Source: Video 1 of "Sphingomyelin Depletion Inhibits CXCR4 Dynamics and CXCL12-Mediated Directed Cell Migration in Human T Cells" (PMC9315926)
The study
The authors treat human T cells (the Jurkat leukaemia CD4+ line and primary T cell blasts) with bacterial sphingomyelinase, an enzyme that converts membrane sphingomyelins to ceramides, and examine the chemokine receptor CXCR4 and cell responses to its ligand CXCL12.

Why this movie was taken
It is the untreated Jurkat condition of a chemotaxis assay; a companion movie shows enzyme-treated cells. Cells are in a fibronectin-coated Ibidi µ-Slide Chemotaxis chamber, with the CXCL12 source (50 nM in one reservoir) at the top of the picture. Single panel, phase contrast, 10× objective, 37°C; no fluorescent marker. Cells appear as bright spots on a dark field. Coloured dots and lines are overlaid trajectories of selected cells tracked in Fiji; no meaning is given for the individual colours, and not every cell is tracked. The methods give one image every 2 min for 20 h, but the time covered by these 181 frames is not stated. Playback is 15 frames/s. No clock or scale bar is visible in the frames supplied.

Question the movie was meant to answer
How do untreated Jurkat cells move in a chamber with CXCL12 at the top, and do their paths have any preferred direction?

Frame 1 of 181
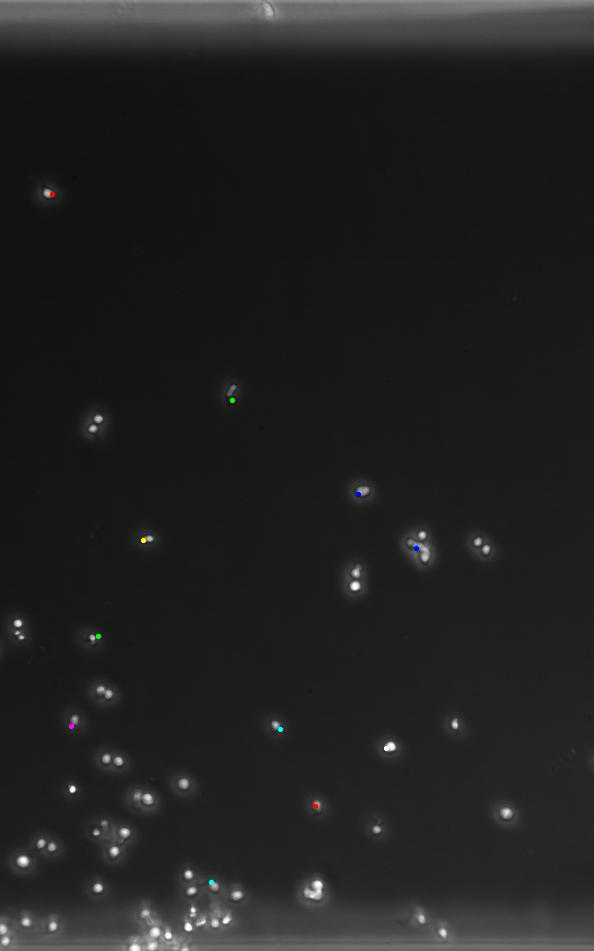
Jurkat cells are CD4+ T-cell leukaemia cells, here resting on fibronectin, which their β1 integrins, chiefly α4β1 and α5β1, can grip. They carry CXCR4, a Gαi-coupled receptor for CXCL12. In other work on T cells, CXCL12 binding activates PI3K and Rac, drives actin polymerisation at a leading edge and myosin contraction at the rear, and strengthens integrin adhesion. A cell with more receptors occupied on one side can polarise toward the source and crawl up the gradient. These cells are untreated, so their sphingomyelin should be intact, and they provide the baseline against which sphingomyelinase is judged: do they travel, and does travel favour the CXCL12 reservoir?

At the start, most cells sit in the half of the channel far from CXCL12, with a dense group at the far edge and only a few nearer the source. This uneven distribution probably reflects loading, and it cannot yet be read as a response. Many cells are compact and round, while a few look elongated. Many lie in pairs or small clumps, which could be recent daughters or adherent neighbours. The tracked cells have no path behind them yet, so motility and direction remain unknown, and the gradient itself is unseen.

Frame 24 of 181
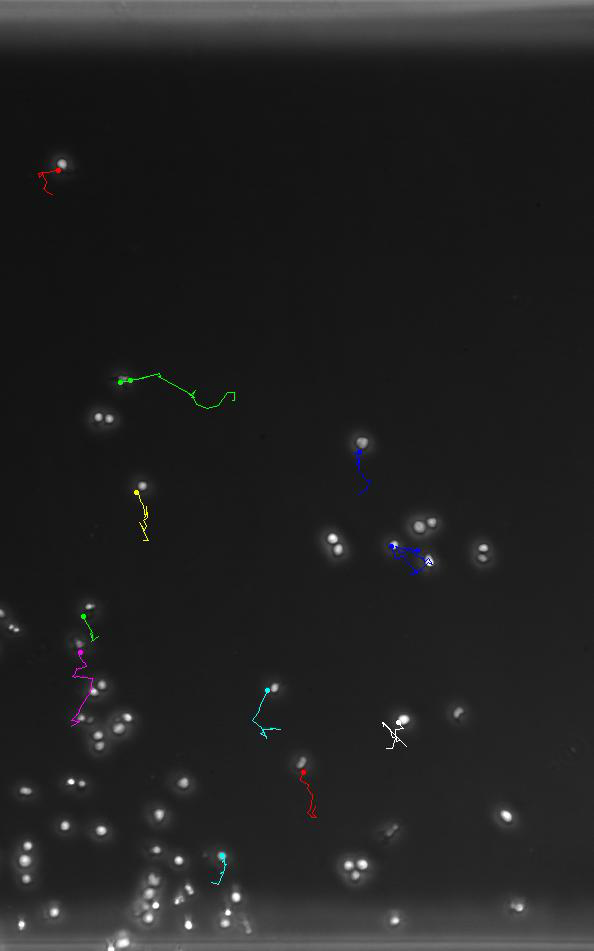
Many Jurkat cells are now crawling, and the tracked ones already lean toward the CXCL12 side. Ten of the eleven tracked cells end nearer the source, mostly by a few cell diameters, through short steps, pauses and reversals. That looks like a biased random walk: protrusions probably still form in several directions, but those facing higher CXCL12 last longer, through CXCR4-Gαi signalling to actin.

The fastest cell shows that speed and direction are separable: it is dim and elongated, as a flattened, polarised cell would be, yet travels mainly across the expected gradient. The tracked cell in the clump gains no ground; the clump loosens, and its zigzag may partly reflect the track switching between neighbours.

Several untracked singles and pairs barely move, which argues against bulk flow carrying everything, although firmly attached cells could resist it. Since the tracked cells were selected, they may overstate the population's response. The gradient remains unseen.

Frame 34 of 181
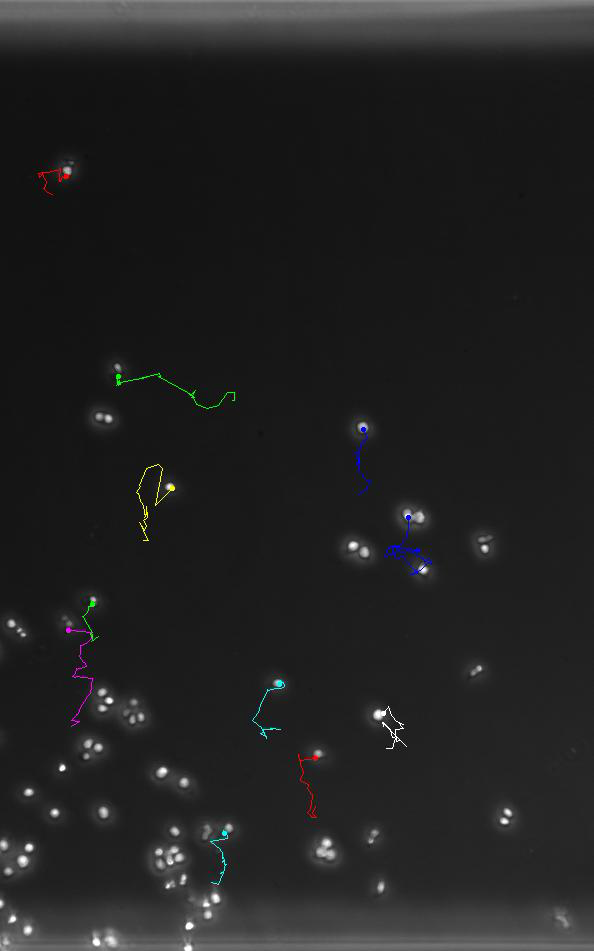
The Jurkat cells keep their forward bias, slackening only slightly as some of them pause, turn or travel sideways. Seven of the eleven tracked cells still advance, four of them by one and a half to three diameters, while the one closest to the source slips back about half a diameter. The cell that had been fastest becomes compact and nearly stops. Another turns dim and elongated as it advances, curves back, then becomes compact and bright again. Motility thus comes in bouts, probably as actin-driven spreading alternates with rounding and weaker adhesion. In other work, dense fibronectin made Jurkat paths in a CXCL12 gradient more random (PMC7231302), so the coating may contribute.

One isolated round cell pinches in the middle and becomes two bodies, each about half its area, which stay side by side. This is almost certainly a division, so some pairs here are sisters rather than cells that met.

Far from the source, neighbouring cells string into a chain and then gather into a compact rosette. That suggests cell–cell adhesion, perhaps LFA-1 binding ICAM-1, competing with directed crawling. The tracked clump cell now gains ground as its track reaches a neighbouring pair, but a switch of identity remains possible.

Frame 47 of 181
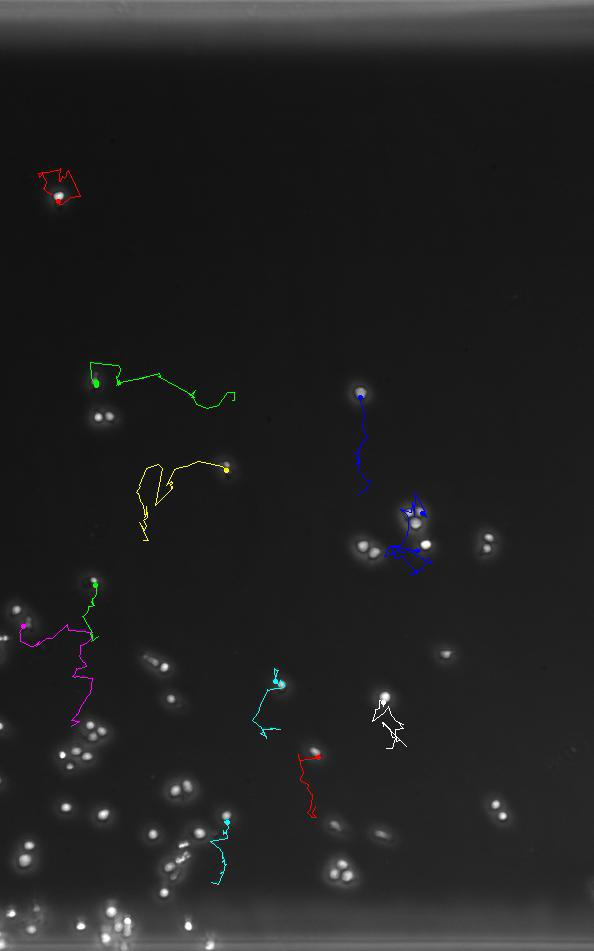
The Jurkat cells keep crawling in separate bouts, and their forward bias weakens and becomes uneven. One single cell makes a steady run of about three diameters toward the CXCL12 side, and another gains more slowly. The cell nearest the source turns back and loses its earlier gain, while others move mostly sideways, stall, or advance and return. Such simultaneous, opposing movements argue against bulk drift. Receptor saturation might explain the retreat, but in other work Jurkat steering saturated only above about 75 nM CXCL12 (PMC7231302), more than the 50 nM source here; a shallow gradient or random turning is likelier.

Two cells again become dim and elongated as they travel. The steadiest climber stays compact, however, so the earlier link between roundness and pausing was too strict; small protrusions may be unresolved at 10×.

Neighbouring clusters far from the source join into an arc, then separate. A group of four loosens into a file, with its leading members moving sourceward. Cell–cell contacts therefore look labile, probably yielding to traction on fibronectin, rather than lastingly blocking migration.

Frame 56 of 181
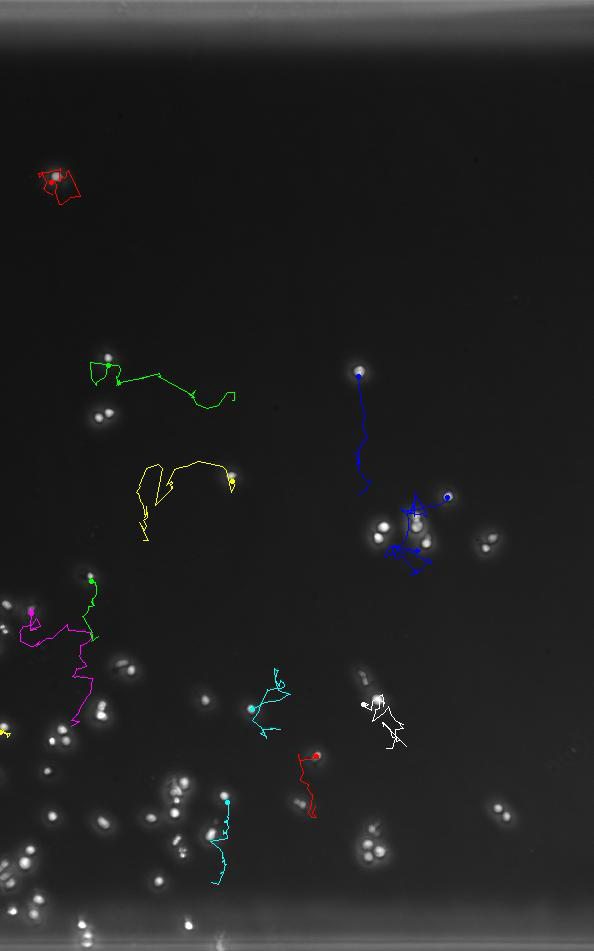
The forward bias recovers slightly, mainly through small gains. Six of the eleven original tracked Jurkat cells advance one to two diameters toward CXCL12; the rest stall, turn sideways or fall back. The steady climber keeps its heading, so some cells hold a stable front-rear axis, probably with Rac-driven actin at the front and myosin contraction behind. The cell nearest the source reverses again and climbs, making random turning likelier than lasting receptor saturation for its retreat. Another cell farther down gives back several diameters.

Untracked cells are motile too: one travels many diameters, mostly sideways and often dim and elongated, until it meets a tracked cell. Another becomes faint and multilobed, then a single compact body, which fits spreading and retraction rather than division.

Contacts keep exchanging. A cell leaves the central clump sourceward, though its track again hops between neighbours, while other cells far from the source gather into a column.

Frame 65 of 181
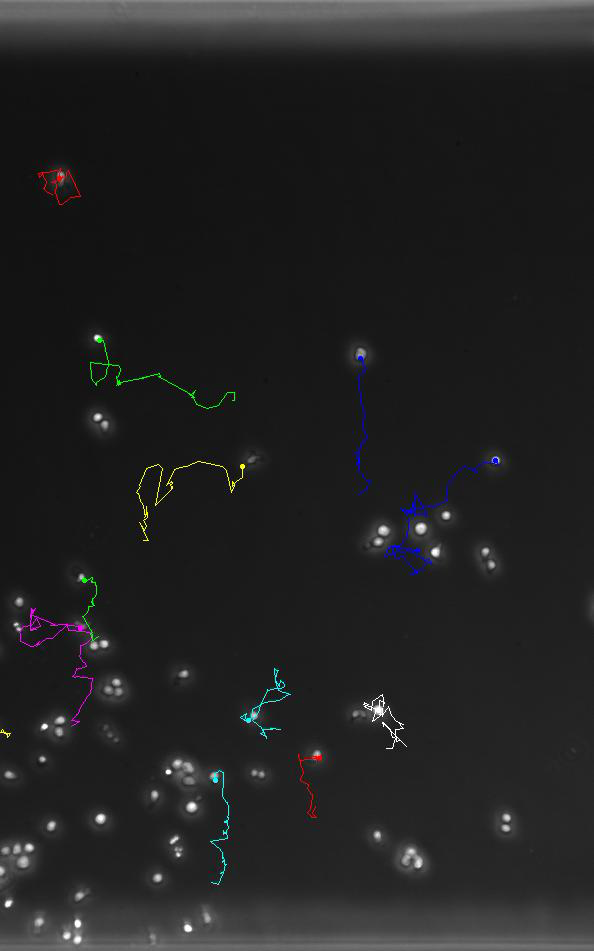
The forward bias persists, carried by a few active Jurkat cells while the rest idle. Five of the eleven original tracked cells gain one to several diameters toward CXCL12. The steady climber continues, and one cell pauses, then turns dim and elongated as it sets off diagonally. Most others stall, and one goes dim as it runs sideways and slightly back. Cells may therefore differ over time in whether they are polarised at all, as well as in how well they read CXCL12.

The cell leaving the central clump now travels as a distinct single, diagonally sourceward, and a second cell separates after it. This supports real escape, whatever the earlier track switching, and probably means traction on fibronectin overcame cell–cell adhesion.

Contact can also capture movers: farther from the source, untracked cells line up in a file that then bunches, while a tracked cell that had climbed straight veers sideways into the group. Adhesion to neighbours, or a local cue from them, could redirect it; chance turning could too.

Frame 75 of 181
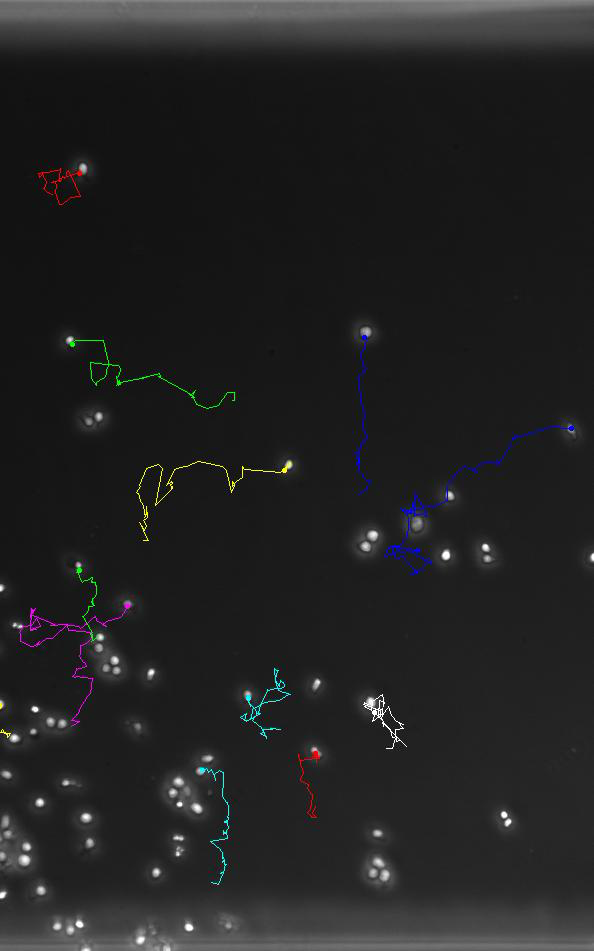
The Jurkat cells go on crawling with a broad, modest sourceward bias, but their fastest runs cross the expected gradient more than they climb it. Eight of the eleven tracked cells gain at least half a diameter and none loses as much. Of the three cells nearest the source, one slides to one side, the next slides to the other, and the third, the steady climber, keeps its nearly straight heading. Such divergence fits independently polarised cells, whose actin fronts are weakly oriented by CXCL12, better than flow. The clump escapee covers about seven diameters sideways for three sourceward. The cell that had run sideways into a pair breaks away diagonally, and another resumes a climb of about two diameters.

Contacts still form and break. An untracked cell leaves a stalled tracked neighbour, going dim and elongated before ending compact and sourceward, while a two-lobed body reaches another tracked cell beside a cluster. Far from the source, a rosette holds its place, then shifts abruptly sideways and slightly back while nearby cells stay put. It is probably poorly anchored and slides as a unit, so that move is weak evidence about chemotaxis.

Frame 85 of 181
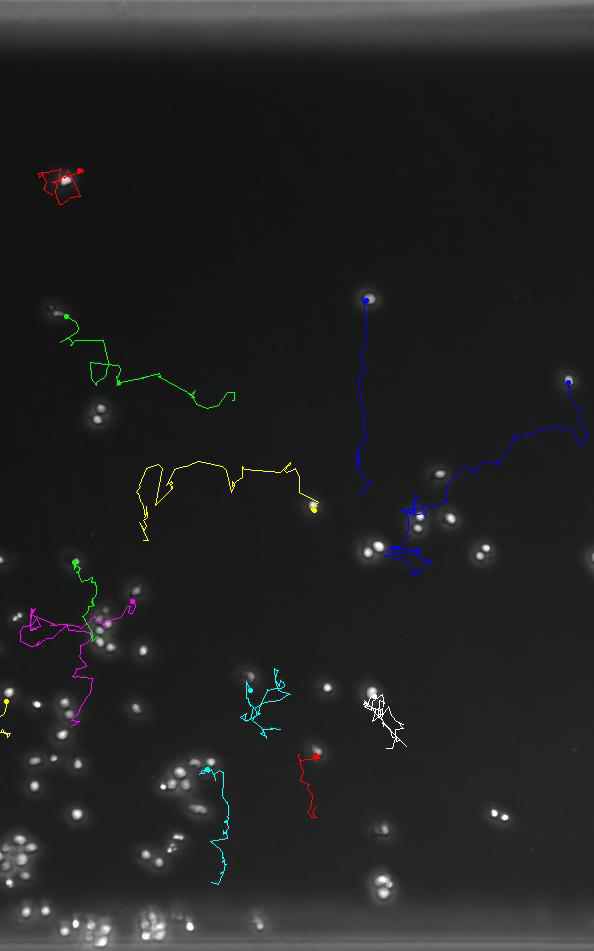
The Jurkat cells hold a forward bias that only a few of them carry. The clump escapee drifts slightly back, then turns and climbs about five diameters toward CXCL12, so a sideways run can be redirected. The steady climber adds about three more on the same heading, and the long sideways mover now climbs too, dim and spread. Two untracked singles beside the old clump also advance, so climbing is not limited to the tracked cells.

Others oppose this: one goes dim and elongated while running several diameters away from the source, then becomes compact, and the cell nearest the source falls back abruptly. CXCL12 probably biases repolarisation without fixing it; chance turning could still explain individual paths.

Near the old clump, a cell that had long been one round body, larger than its neighbours, widens, becomes notched and forms two touching bodies, each about half its area. Two overlapping cells would hardly stay a single round body for so long, so this is probably cytokinesis, though no DNA label confirms it. Far from the source, rosettes tighten while smaller groups loosen, so labile adhesion still competes with crawling.

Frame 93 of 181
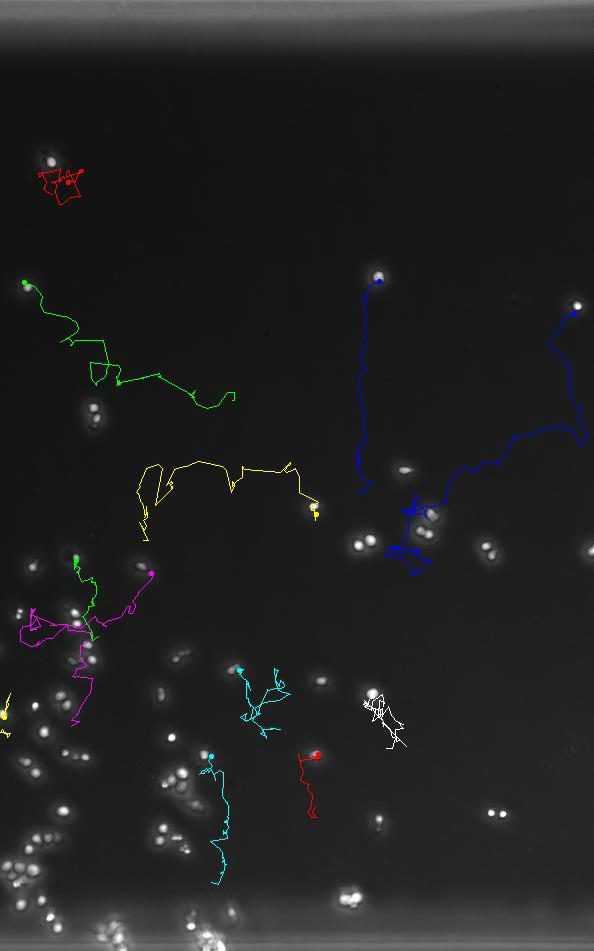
The Jurkat cells' sourceward bias strengthens, again carried by a minority that stay motile. The clump escapee gains about seven diameters while swerving to one side and back, alternating dim, spread forms with a compact one. This fits a polarised cell whose actin front keeps reorienting around a weak CXCL12 cue. The long sideways mover now advances diagonally, and the cell that broke from its neighbours gains about two and a half diameters. The steady climber slows and veers slightly; several other tracked cells barely move. The cell nearest the source shifts suddenly sourceward and sideways while its track marker stays behind, so that path now underreports it.

Farther from the source, an untracked cell peels off a cluster, crawls mostly sideways while dim, then rounds up. A rosette loosens into smaller groups, and the old clump's cells overlap, then separate into a file. Traction probably keeps winning locally over labile cell–cell adhesion, but release does not guarantee climbing.

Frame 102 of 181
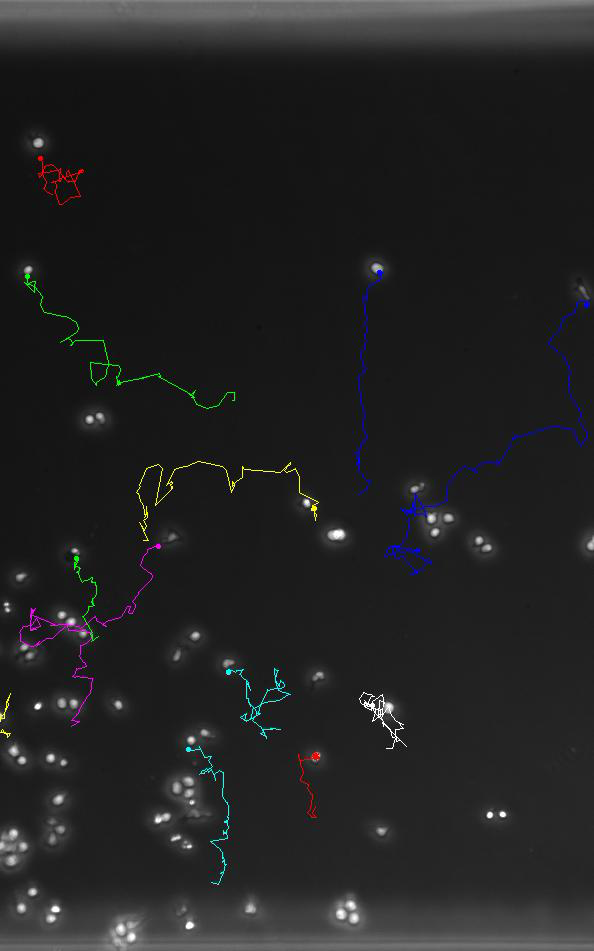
The tracked Jurkat cells slow, while several untracked ones supply the clearest climbing. The steady climber and clump escapee each gain less than a diameter or so, although the escapee ends dim and elongated, probably repolarising. One tracked single gains about two diameters, compact at first and later dim and spread. The cell nearest the source dips, then climbs slightly. Another advances briefly and falls back, and one slides sideways.

An untracked cell leaves a file far from the source, goes dim and elongated while moving sideways, then climbs about four diameters before rounding up. Two others climb until they lie almost in contact. Turning sourceward after release fits a CXCL12-biased actin front, though chance remains possible. Against this, an untracked single drops back beside the old clump.

A close pair shifts sideways as its cells overlap, and the large group at the far corner gathers neighbours, then loosens. Another pair stays fixed, so bulk flow still explains little.

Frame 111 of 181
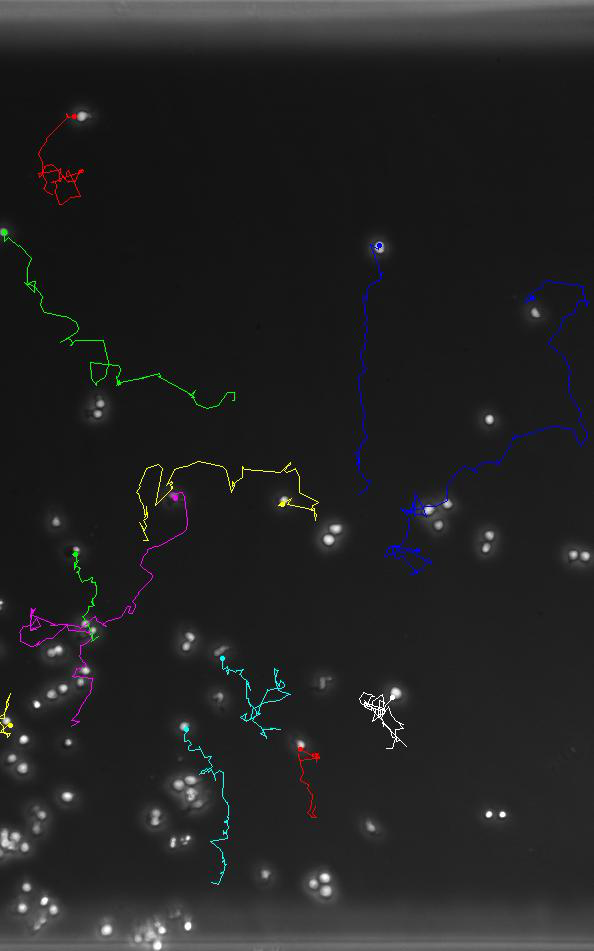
The Jurkat cells regain sourceward bias, now clear in tracked and untracked cells together. The cell nearest the source, long confined, climbs about two and a half diameters and then runs sideways. Another upper cell moves diagonally to the field edge, and the one that broke from its neighbours gains about four diameters; several others gain roughly one. Against this, the clump escapee runs sideways and falls back, and another tracked cell backtracks sideways. Confined cells can thus repolarise and climb while good climbers lose their heading, as expected if CXCR4 signalling only biases where actin fronts form.

The untracked single that had dropped back beside the old clump brushes past it, turns, and travels about seven diameters sourceward and as far sideways. A second untracked single, at the side of the field, climbs about five. Another, dim and elongated, leaves a tracked neighbour and climbs. One cell spreads into lobes with little travel, so spreading alone is not migration.

Elsewhere the two bodies of a pair look like one bright body for a frame or so, then two again. Such brief overlap differs from the long-lasting round body that became two earlier, so it does not weaken the case for division there.

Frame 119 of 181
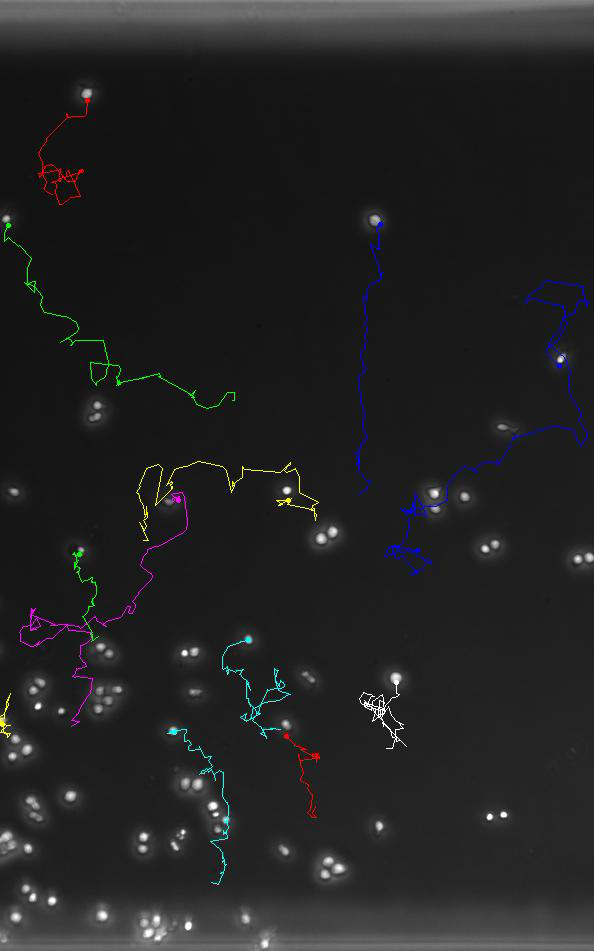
The Jurkat cells keep a modest sourceward bias, and the clump escapee runs clearly against it. The steady climber gains about three diameters and the cell nearest the source about two toward CXCL12, and several others gain roughly one to two, some diagonally. The escapee retreats about four or five diameters, moving mostly as a compact body. The cells that climb in the same interval argue against flow, so its polarity has probably swung away from the source. Partial loss of CXCR4 response is possible, but chance turning suffices. Three lower tracked cells scarcely move sourceward.

An untracked single near the escapee's old path turns dim and elongated as it slides sideways, while another crosses to the field edge with some sourceward gain.

Far from the source, the large rosette opens into a pair and a short file, while a file closer to the source, across the field from the old clump, bunches into a cluster. Adhesion and traction thus prevail in different places at once. One close pair merges into one bright body, then reappears with its axis turned, so two cells probably rolled over each other rather than divided.

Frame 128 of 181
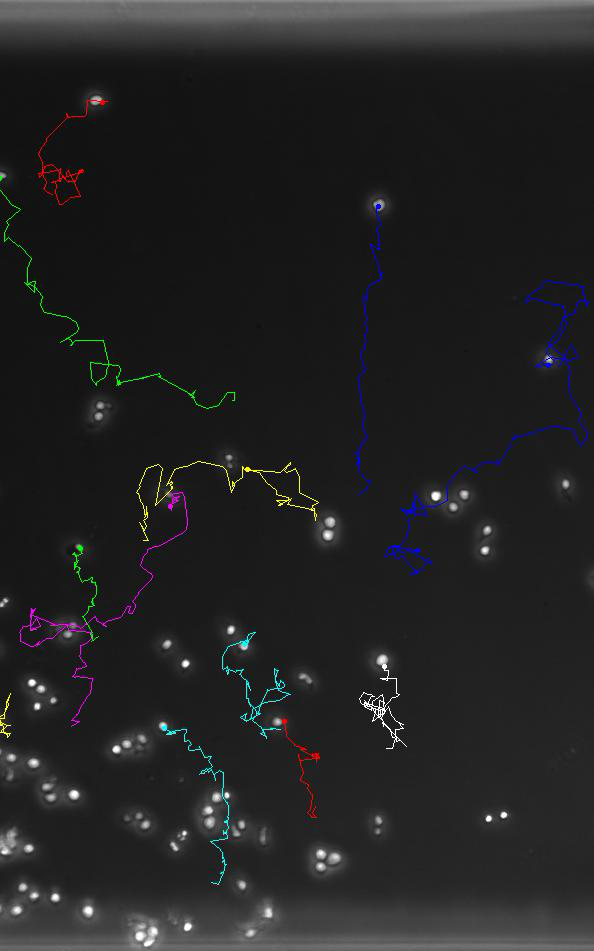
The tracked Jurkat cells keep their sourceward bias, while the untracked ones on average slip slightly back. The upper cell at the field edge climbs about four diameters, and the steady climber and one lower single gain about one and a half. The clump escapee stops retreating and dithers sideways, so its reversal was a bout, as random turning predicts. Another tracked cell runs about six diameters sideways and three sourceward, ending dim and multilobed, probably flattened by actin-driven spreading.

An untracked single near the escapee's path goes the other way, about six diameters away from the source and as far sideways. CXCL12 therefore still does not fix every polarity axis.

A cell leaves an untracked pair, elongates and settles beside a tracked cell, while two lower groups merge. Across the field from the old clump, the newly bunched cluster shifts several diameters away from the source as it unrolls into a file, while the nearest tracked cell barely moves. This resembles the earlier rosette slide: cell–cell adhesion probably holds the group together while its grip on fibronectin is poor, making it weak evidence against chemotaxis.

